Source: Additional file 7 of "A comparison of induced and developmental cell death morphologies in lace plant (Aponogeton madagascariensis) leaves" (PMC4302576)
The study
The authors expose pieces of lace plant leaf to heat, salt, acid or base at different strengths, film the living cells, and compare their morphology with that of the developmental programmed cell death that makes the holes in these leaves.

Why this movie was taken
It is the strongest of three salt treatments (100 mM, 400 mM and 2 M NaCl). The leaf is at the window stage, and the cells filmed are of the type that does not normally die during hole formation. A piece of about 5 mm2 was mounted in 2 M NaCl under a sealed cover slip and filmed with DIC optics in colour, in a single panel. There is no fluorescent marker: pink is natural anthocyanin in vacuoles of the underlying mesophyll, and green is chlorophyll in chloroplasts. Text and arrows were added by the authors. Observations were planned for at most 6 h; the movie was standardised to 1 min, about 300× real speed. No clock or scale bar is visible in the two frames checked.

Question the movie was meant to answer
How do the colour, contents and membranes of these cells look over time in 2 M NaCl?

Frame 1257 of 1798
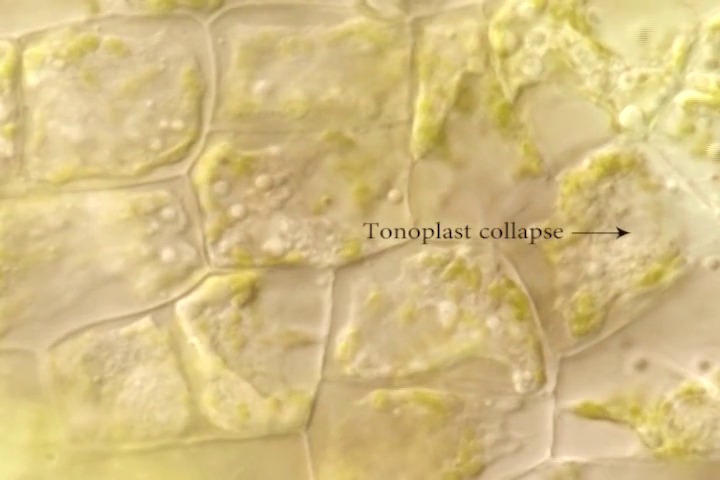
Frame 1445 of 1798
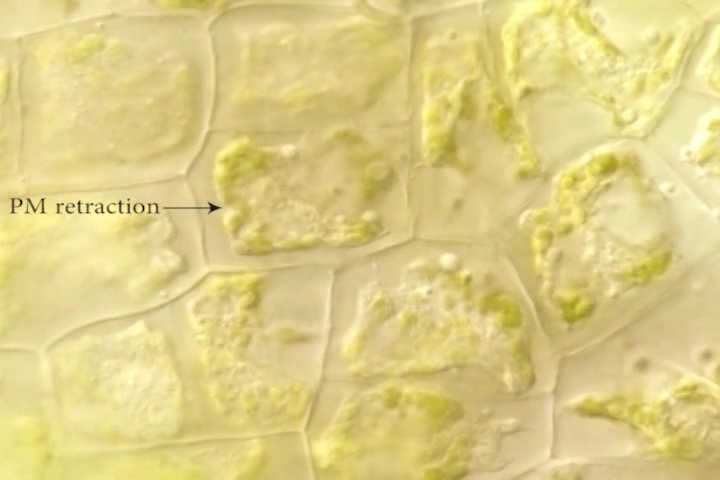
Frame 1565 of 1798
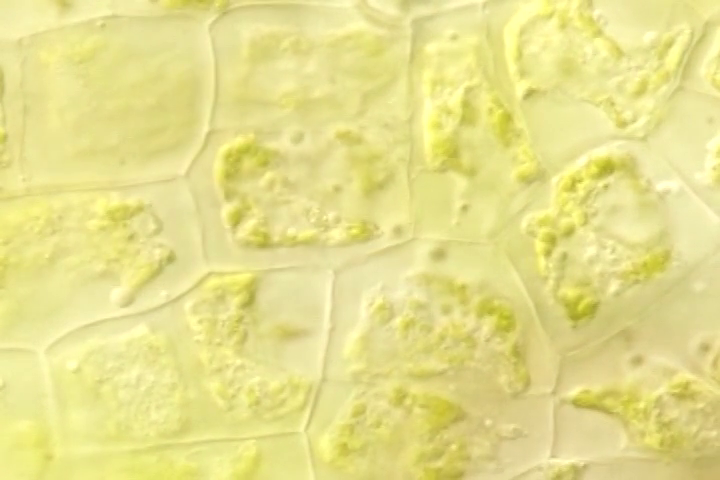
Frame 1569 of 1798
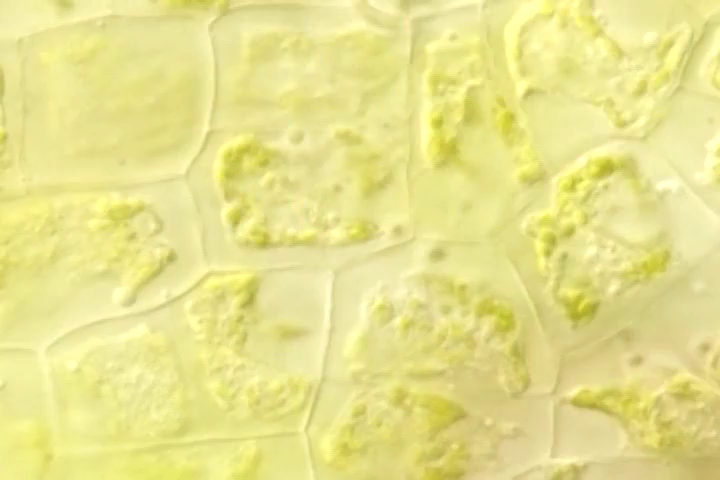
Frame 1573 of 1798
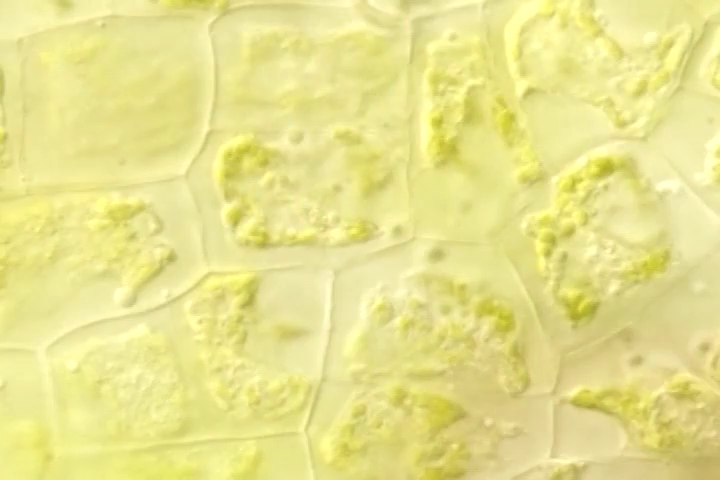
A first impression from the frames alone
The residual tint clears as a front across the tissue, in a different order from cell collapse. Seen: the brown-pink tint does not fade evenly. The lower-left corner is already bright yellow-green by 1078-1181. By 1489 the left half has cleared while the lower right stays tinted. By 1591 only the lower-right corner is tinted, and by 1643-1797 it has gone. My notes treated this as a field-wide colour shift, but an exposure or white-balance change should act everywhere at once. Collapse does not follow this order: the right-hand cell fails early, while the far-left and upper-left cells, in already cleared tissue, fail last. Established: anthocyanin dilutes when it leaks, and it changes hue or loses colour as pH rises. Inference: a front of pigment loss, salt entry or pH change may cross the mesophyll independently of the membrane state of the focal cells. Drift in illumination or condenser alignment is the main rival.

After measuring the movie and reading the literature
Part of the pink tint clears in patches
In one film of lace plant leaf dying in strong salt, most of the leftover pinkish tint fades slowly everywhere, but about a seventh to a quarter of the local change comes in a few sudden patches that jump around the field instead of sweeping across it.

The tests that would settle the cause are missing: no focal series through the mesophyll, no blank area, no locked exposure and no second 2 M NaCl movie. What follows is one leaf piece.

A lace plant leaf in 2 M NaCl loses its pink-brown tint as it dies. The first reader saw a front crossing from lower left to lower right, out of step with cell collapse. The uneven clearing is real. The front is not supported. The mismatch with collapse is suggestive only.

Most of the change is a slow rise of green over red across the field from about frame 1200. On top of it the detector finds four late patches, which by eye are five: centre-top near 1498, bottom near 1519, upper left near 1555, right near 1594, bottom right near 1621. They carry 14-28% of the local colour change. A planar front explains at most 7% of the timing, whereas the same test on the 3 mM HCl movie finds a sweep explaining 68%. No spread is resolved inside three of five patches; the other two have weak outer rings 6-12 frames late.

Field-wide drift cannot make the patches: the far field changes ln(G/R) by 0.003-0.014 while the patches change by 0.028-0.050, and no darkening patch passes the same threshold. Green changes most in five of five, as expected for a pink pigment, but blue clearly exceeds red in only three of five. Drift may explain the brightening after 1620. A drift-corrected variant gave events of both signs, and moving contents spoil the water control.

Patches clear in gaps beside shrunken protoplasts and span several surface cells. Six of eight surface cells collapse before local half-clearing and two after; the orders do not correlate (rho 0.17, p 0.69), but eight approximate times cannot show independence. Only the upper-left cell is cleared by a patch before it collapses.

The best reading, inferred and not seen, is that out-of-focus mesophyll cells, where the paper places anthocyanin, fail one after another. Against it: patches exceed cell size, the second coincides with a refocus, and the third has an edge along a surface cell border.

The source paper reports gradual colour change and end points only. The nearest paper opened, PMC3466136, notes mesophyll membranes collapsing before epidermal ones in developmental death. What remains new is the patchy, stepwise part of the loss, in one movie.

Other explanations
1. Travelling front of salt, pH or leaked pigment: about 12%. For: lower right is last; E2 and E4 outer rings lag 6-12 frames. Against: R2 at most 0.07, jumping order, no spread resolved in 3 of 5 patches; HCl movie passes the same test. A front that triggers cells after variable delays is not excluded.
2. Lamp, exposure, white balance or condenser drift: about 5% for the patches, but a likely part of the slow rise and of the brightening after 1620. Against for patches: in each window the far field changes ln(G/R) by 0.003-0.014 while the patch changes by 0.028-0.050.
3. Out-of-focus debris, bubble or crystal moving in the light path: about 8%. Against: 5 of 5 green-weighted and persistent. Not excluded without a blank area.
4. Pigment loss from the focal cells at their own collapse: about 8%. Against: orders do not match (rho 0.17, n 8), upper-left clears first, patches cross walls. For: E3's edge follows a cell border.
5. Refocus or splice: about 7%. Steps near 454-523 and 787-808 are of this kind and E2 is near a refocus; the other four patches show no visible refocus.

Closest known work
Nearest, PMC3466136 (opened in passages): developmental death in the same species; anthocyanin reduction is the first visible change, and its file 6 legend says mesophyll plasma membranes begin collapse before epidermal ones, with synchrony. Same: the two layers die at different times. Differs: developmental, no salt, mesophyll first; here 6 of 8 focal surface cells collapse before local half-clearing. Left as new: the patchy, stepwise part of the pigment loss in 2 M NaCl.
PMC4302576 (source, opened): gradual colour loss in 2 M NaCl, no spatial order.
PMC5486552 (opened in passages): lace plant anthocyanin is in mesophyll and lost first at the areole centre; no salt, no steps.
PMC5128010 (abstract opening only): OsVPE3 suppression attenuates vacuole rupture in rice salt-induced death; no pigment imaging seen.
PMC6963288 (abstract opening only): anthocyanic onion cell patches; no death.
Seven title/abstract searches found nothing on stepwise deep-layer pigment loss against surface collapse; that is a limited search.

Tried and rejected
Front by plane fit: rejected here, accepted in HCl. Outward spread within patches: not resolved in 3 of 5. Field-wide exposure: rejected for patches, kept for late brightening. My earlier idea that gradual greening is mainly a sum of sudden events: rejected, steps are only 14-28%. Claim of uncoupled death clocks: withdrawn, n 8 with approximate times; some frame-difference peaks were label changes (about 1363, 1510-1516) and were set aside. A drift-corrected step test gave more darkening than clearing events in the main movie at 0.010 (12 vs 8; 5 vs 6 at 0.015). Several lie beside splices or real steps, as trend and median subtraction would produce, so I reran without trend correction: 0 darkening at 0.015 in all windows. In absolute terms at 0.010-0.015 the late patches merge into one or two large events, so separating them needs field-median subtraction or the 0.020 threshold (4 events). A check gave no output.

